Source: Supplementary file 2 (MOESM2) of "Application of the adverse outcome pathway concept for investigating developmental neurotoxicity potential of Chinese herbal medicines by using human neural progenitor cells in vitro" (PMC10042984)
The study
The authors grow human fetal cortical neural progenitor cells as floating neurospheres, plate them without growth factors on poly-D-lysine/laminin, and test what extracts of two Chinese herbal medicines, Lei Gong Teng (LGT) and Tian Ma, do to neurodevelopmental processes in vitro.

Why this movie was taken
It is one of four time-lapse files made to examine cell movement and attachment with and without LGT. Neither the caption nor the frames give the treatment; from file order and appearance it is probably the untreated control, but this is unsure. A single plated sphere is filmed in transmitted light (grey, no fluorescent marker) on a widefield system with a 10x air objective. The dark round body is the sphere core; the area around it is the migration area. Images were recorded every 5 min over 24 h; the file has 258 frames, so its exact span is unsure. No clock or scale bar.

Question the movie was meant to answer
How do cells at the edge of a plated neurosphere move and attach to the matrix over the first day, for comparison between conditions with and without LGT?

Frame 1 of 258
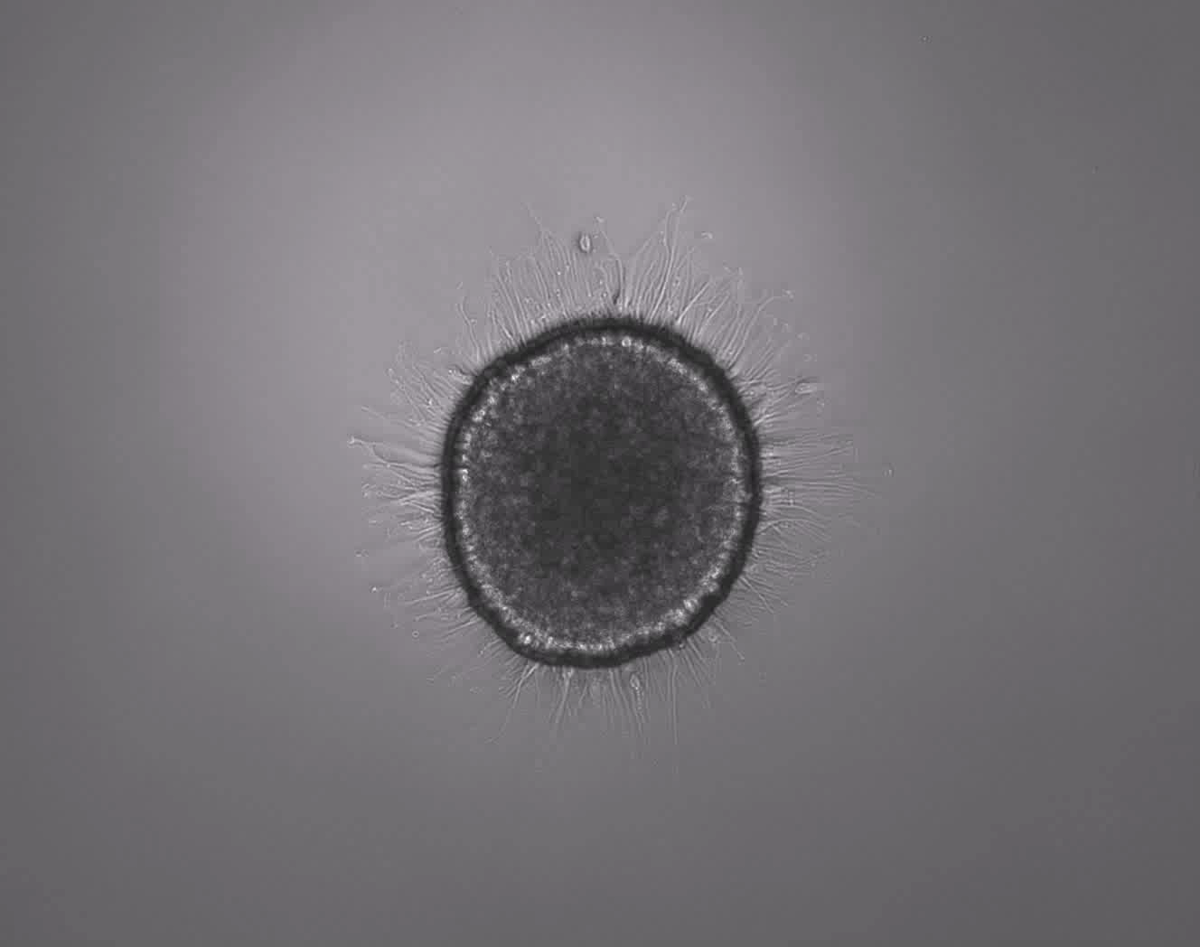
A human cortical neurosphere, a ball of neural progenitors held together by cell-cell adhesions, has already attached and is sending processes out onto the matrix. Growth factors normally keep such cells proliferating. Without them, and on laminin, the progenitors leave the ball and begin to differentiate. In other neurosphere work, integrins bind laminin and couple it to actin, so the leading process grips and pulls; radial glia-like cells come out first and form a scaffold that young neurons later follow. The experiment asks how well cells at the rim carry out this attachment and exit over about a day, and whether LGT disturbs it; this sphere is probably an untreated control.

At this first frame the outgrowth is mostly processes. Thin, nearly straight fibres radiate from the whole circumference, many reaching about half the core's radius or less, so adhesion is working all round the sphere. Only a few small oval bodies lie among or beyond them, and they could be early migrants or loose cells. The core stays compact with a smooth rim, too thick for light to pass well, which suggests most cell bodies are still inside. Recording therefore probably began some time after plating. Fibre shape alone cannot separate glial processes from neurites.

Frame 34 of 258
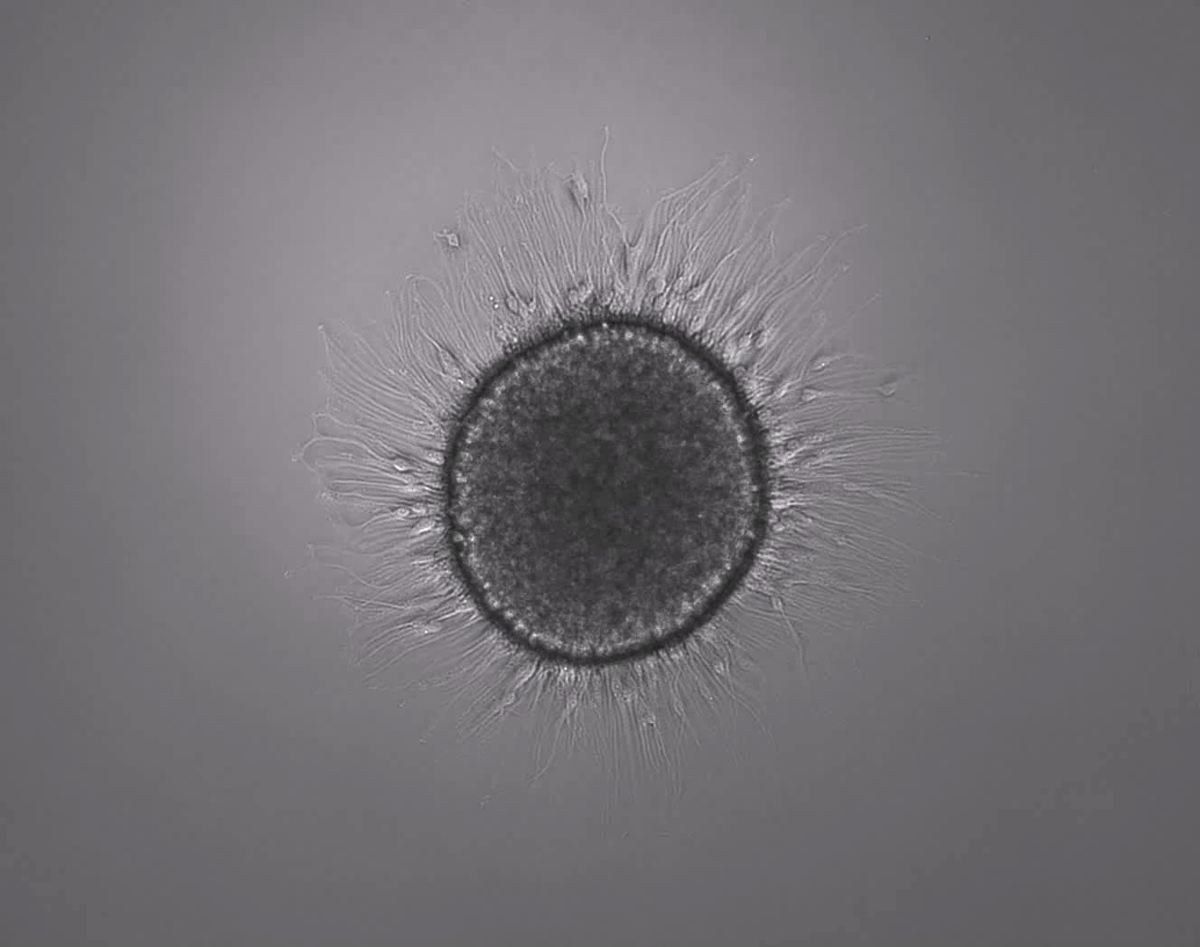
The sphere has moved from gripping the matrix to releasing cells. Over roughly two and three-quarter hours, if frames are 5 min apart, processes lengthen all round, many now reaching about one core radius, and cell bodies emerge behind them. A few somata appear early at the rim; later many spindle-shaped ones crowd the bases of the fibres. This order fits process-led migration: the leading process anchors first, then actomyosin and microtubule motors probably draw the nucleus forward, as in other migrating neural cells.

Speeds differ. Most somata stay close to the rim, while one that emerged early travels well out into the fibre zone. The oval bodies seen outside at the start also moved steadily outward, so they look like true migrants rather than loose debris.

The core does not shrink. It widens by about 3%, and the cells inside it move apart by a similar amount, so the ball is already flattening while only a small fraction of its cells has left. Its dark edge thins too, probably because the steep margin becomes shallower as peripheral cells spread and exit. Nothing here suggests impaired attachment.

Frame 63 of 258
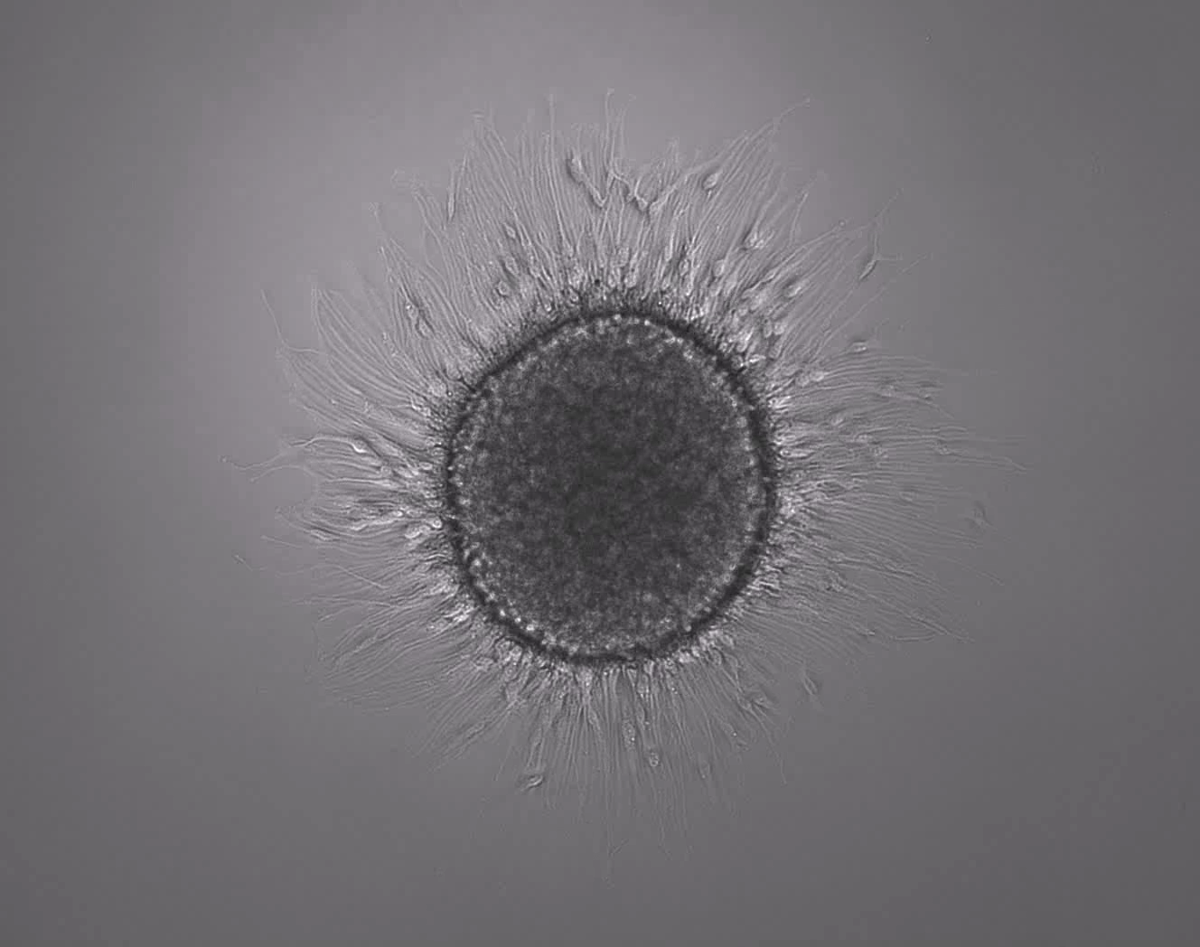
The sphere is now feeding a steady stream of cell bodies into the fibre zone, so nuclear movement is starting to catch up with process extension. Over about 2.4 hours (at 5 min per frame), fibre tips advance by roughly a quarter to two-fifths of a core radius, while many spindle-shaped somata leave the rim and spread among the fibres. Most stay aligned radially, as expected if cells follow their own anchored processes or neighbours' fibres; unlabelled images cannot separate these.

Migration remains individual. One soma travels from near the rim almost to the fibre tips, whereas an early leader advances little. Another early migrant changes from compact and branched to slender, probably as one leading process becomes dominant. Some sectors release more cells than others, perhaps because local adhesion or cell maturity differs.

The core widens by another 3% or so, the same slow spreading as before, while its margin becomes increasingly fringed by exiting cells. Its large reserve, possibly with some continued division, could hide the loss. Attachment still holds all round.

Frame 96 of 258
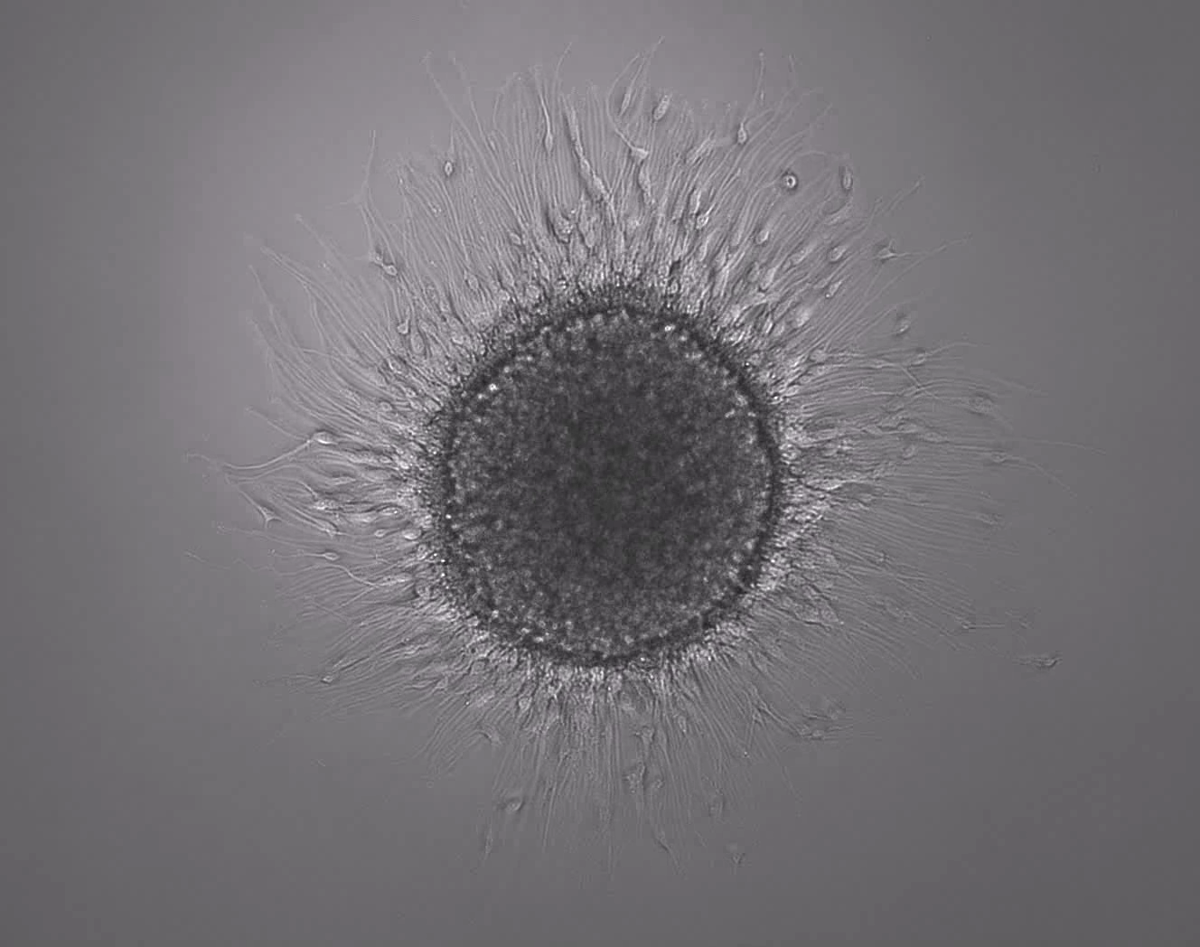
The migrating cells are now filling the outer fibre zone, so cell bodies follow the path their processes opened. Over about 2.75 hours, fibre tips advance by up to roughly two-fifths of a core radius, while leading somata move well out and new ones replace them near the rim. On one flank a soma moves out along a long leading process that splits into branches near its end, as if testing more than one anchor point. On the opposite side a lone cell now lies at or beyond the local fibre fringe, so it probably grips the matrix directly instead of following fibres.

One migrant far from the core has just rounded up. It could be entering mitosis, since plated progenitors can still divide, but loss of adhesion or early death looks similar; two daughters would settle it. Another outlying migrant shows that shape alone is not proof: it withdraws its processes, stays compact for about half an hour, then becomes oval again as a single cell.

Sector differences persist, with sparser somata and little tip advance along one arc. The core keeps widening by about 4%, and its margin grows more ragged as peripheral cells exit.

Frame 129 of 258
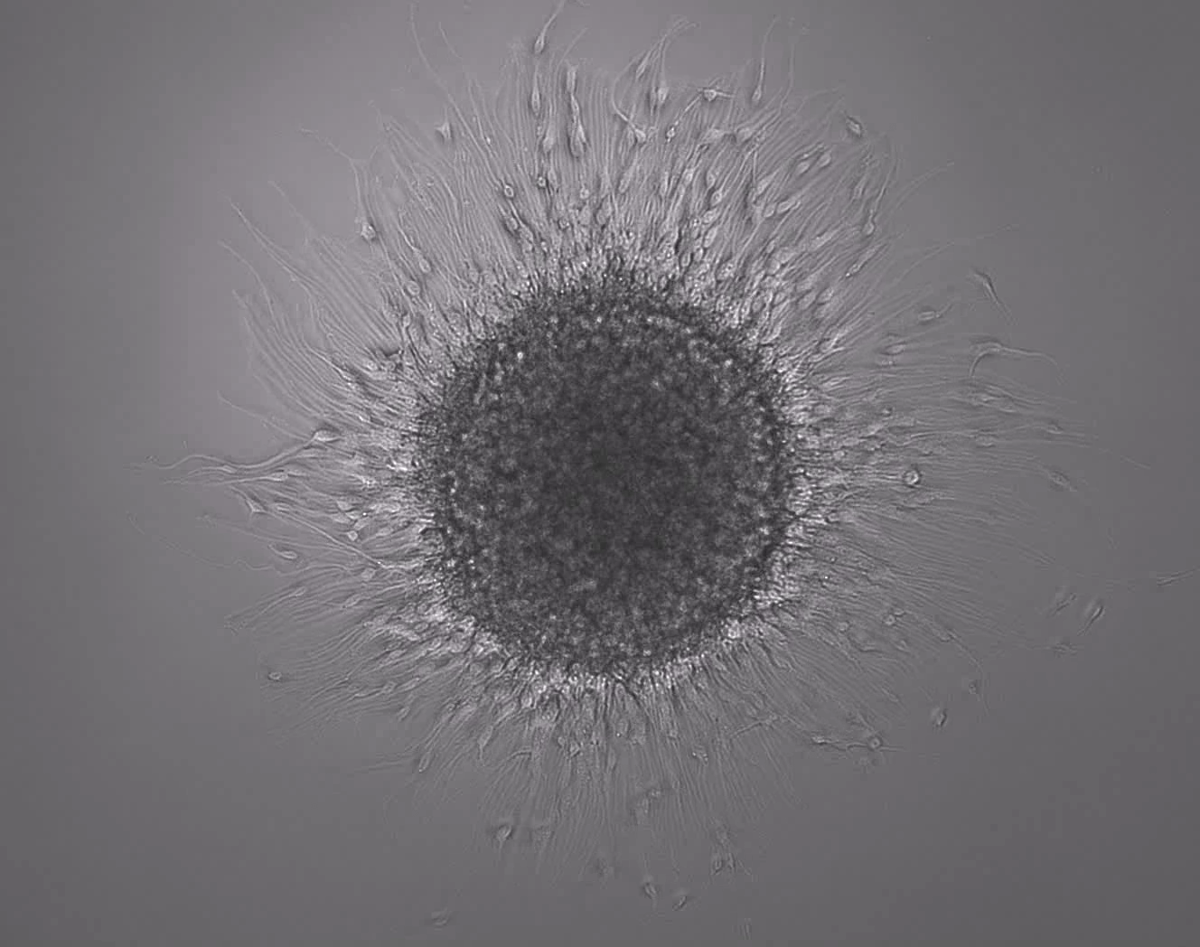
Migrants are now dividing on the way out, and the sphere keeps spreading while it releases cells. The outer migrant that had rounded up cleaves about 55 min after rounding; the two halves flatten within about half an hour and two cells then lie side by side. Nearer the collar a second cell withdraws its processes, rounds for about 50 min, splits into two equal round daughters and lets them flatten again. So rounding is mitotic in these two cells, not death or detachment. In other human neurosphere cultures, cells that have left the core still carry the proliferation marker Ki-67 after a day (PMC8915868).

Over about 2.75 hours the core widens by about 3 to 4%, as before, while its sharp dark rim breaks up, most clearly in the last hour. The steep edge is probably slumping into a shallower slope as outgoing cells pull on it and matrix adhesion gains over cell-cell adhesion; a focus shift could exaggerate the change at the rim. Exiting somata now form a dense collar.

Process growth and nuclear movement can separate: on one flank the soma with the branched leading process hardly moves while that process lengthens further. Elsewhere somata advance, and several cells now lie at or past the fibre fringe, even in the sparser arc, so pre-existing fibres are not essential for moving on this matrix.

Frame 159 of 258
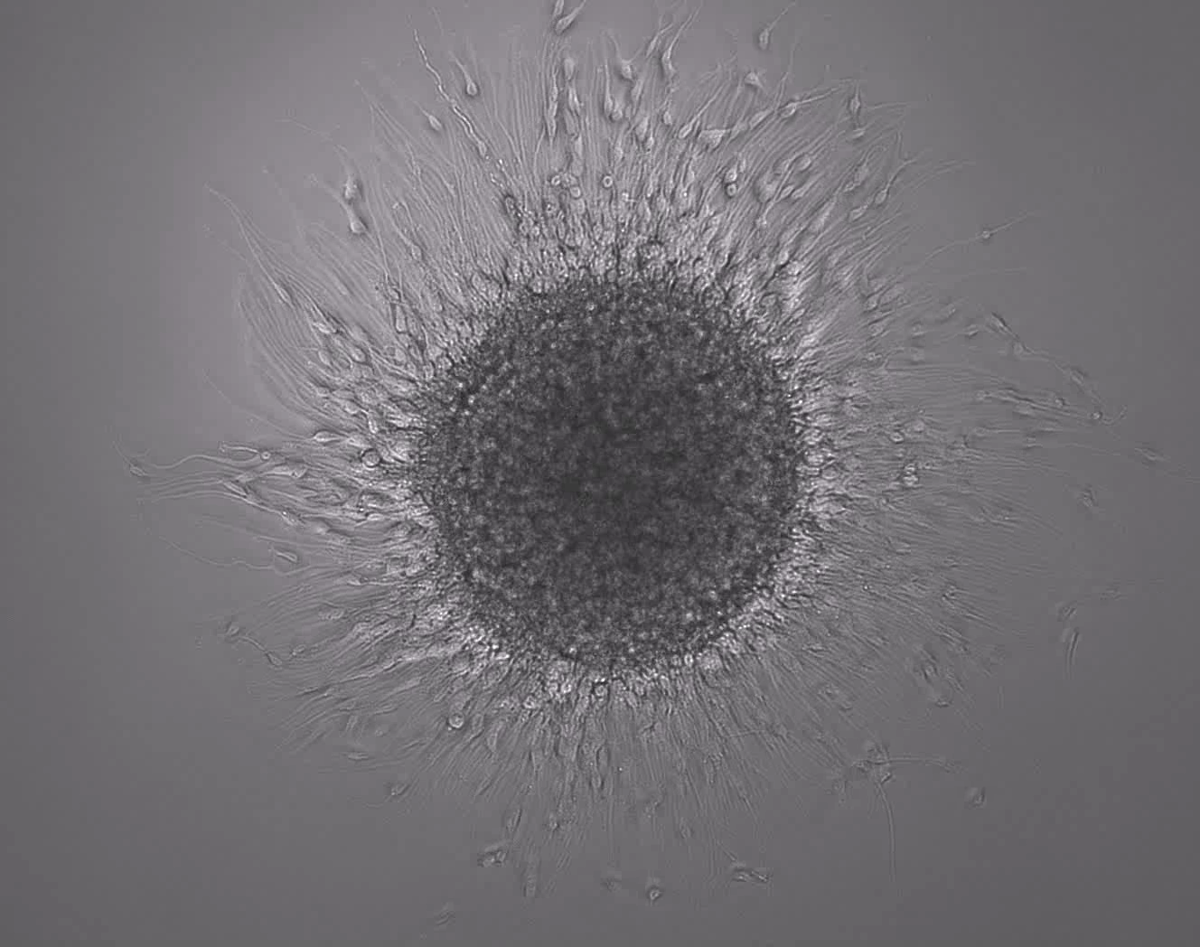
The migrating population is now spreading through territory its processes already hold: over about 2.5 hours fibre tips gain only about an eighth of a core radius where I can follow them, while somata leave the collar and fill the fibre zone. The flank around the branched process shows this best, with many spindle-shaped bodies now well beyond the rim. Once fibres are anchored, nuclear movement probably sets the pace. Near the sparser fringe one cell, or a small cluster, now sends long processes in several directions, so guidance probably weakens away from the dense radial fibres.

Division continues among the migrants. A cell near the collar rounds for about 40 min, cleaves into two round daughters, and both flatten within a few frames. Another, farther out among the fibres, stays round for about two and a half hours and then elongates and cleaves just as this interval ends. Long rounding can therefore also end in division, here perhaps after a slow or delayed mitosis.

The core barely widens further, but its dark rim keeps softening, consistent with continued flattening at the margin. Attachment holds all round.

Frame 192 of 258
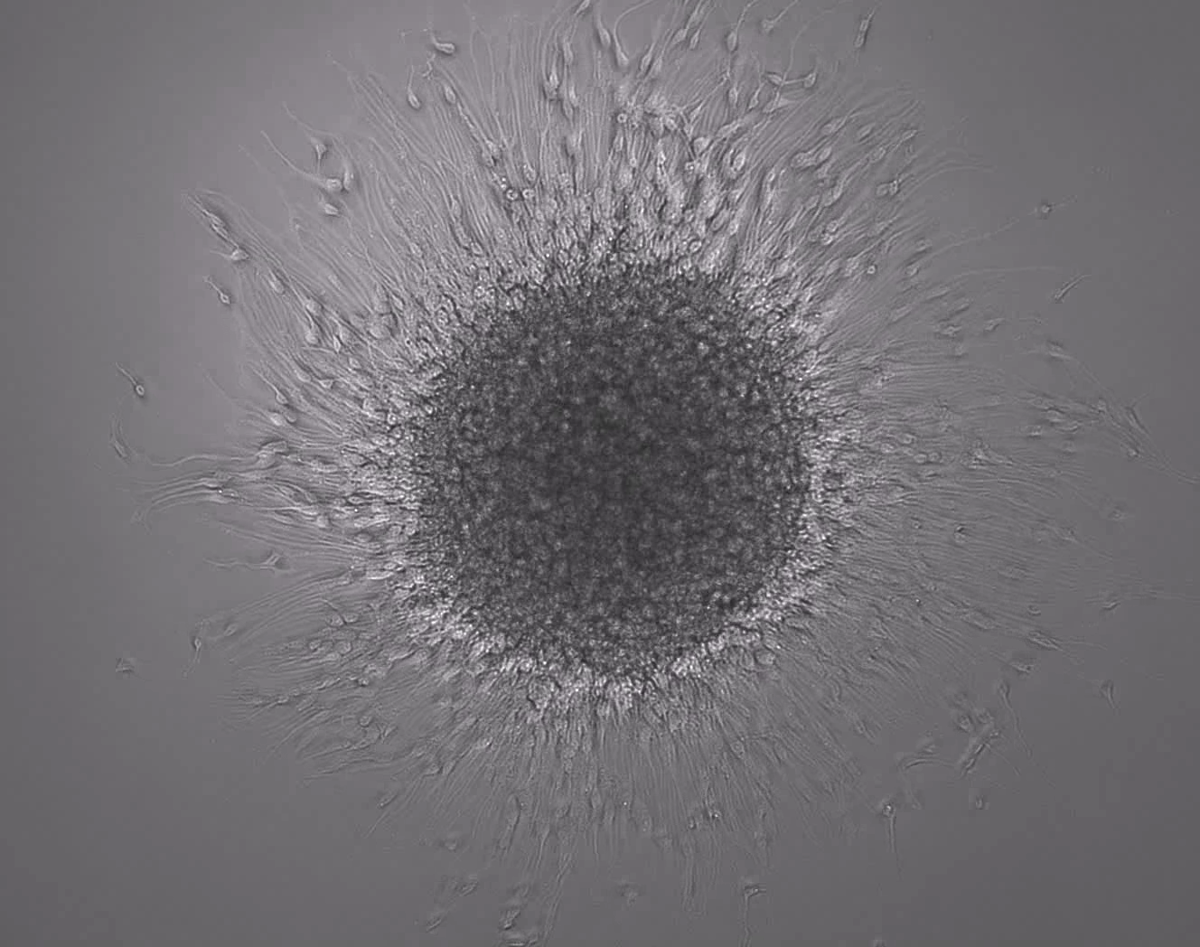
Cell bodies are catching up with the process front. Over about 2.75 hours, spindle-shaped somata reach the fibre tips in the shoulder sector beside the branched-process flank, where the tips gain little. On that flank the process ends hardly advance. Nuclear translocation therefore still dominates there.

A lone migrant on the opposite side shows the mechanism best, and it runs both ways. Its small soma sits on one long process and first slides back toward the sphere by about a sixth of a core radius, then shoots outward by about a quarter in some 20 min, slips back again, and finally runs out by about two-fifths in 45 min. The net gain is about a third of a core radius. Such saltatory movement suggests that the nucleus is pulled in bouts, probably by forces at both ends of the process, with the outward pull winning.

Near the sparse fringe the long arms persist, but the bodies at their junction have separated, and one sits at the base of an arm. Near the collar on the sparser side a cell cleaves about an hour after rounding, so division accompanies migration here too.

The core's overall width changes little, but its rim becomes more diffuse and the collar broadens, consistent with continued flattening and recruitment. Some migrants are near or past the field edge, so spread is underestimated there. Attachment shows no general failure.

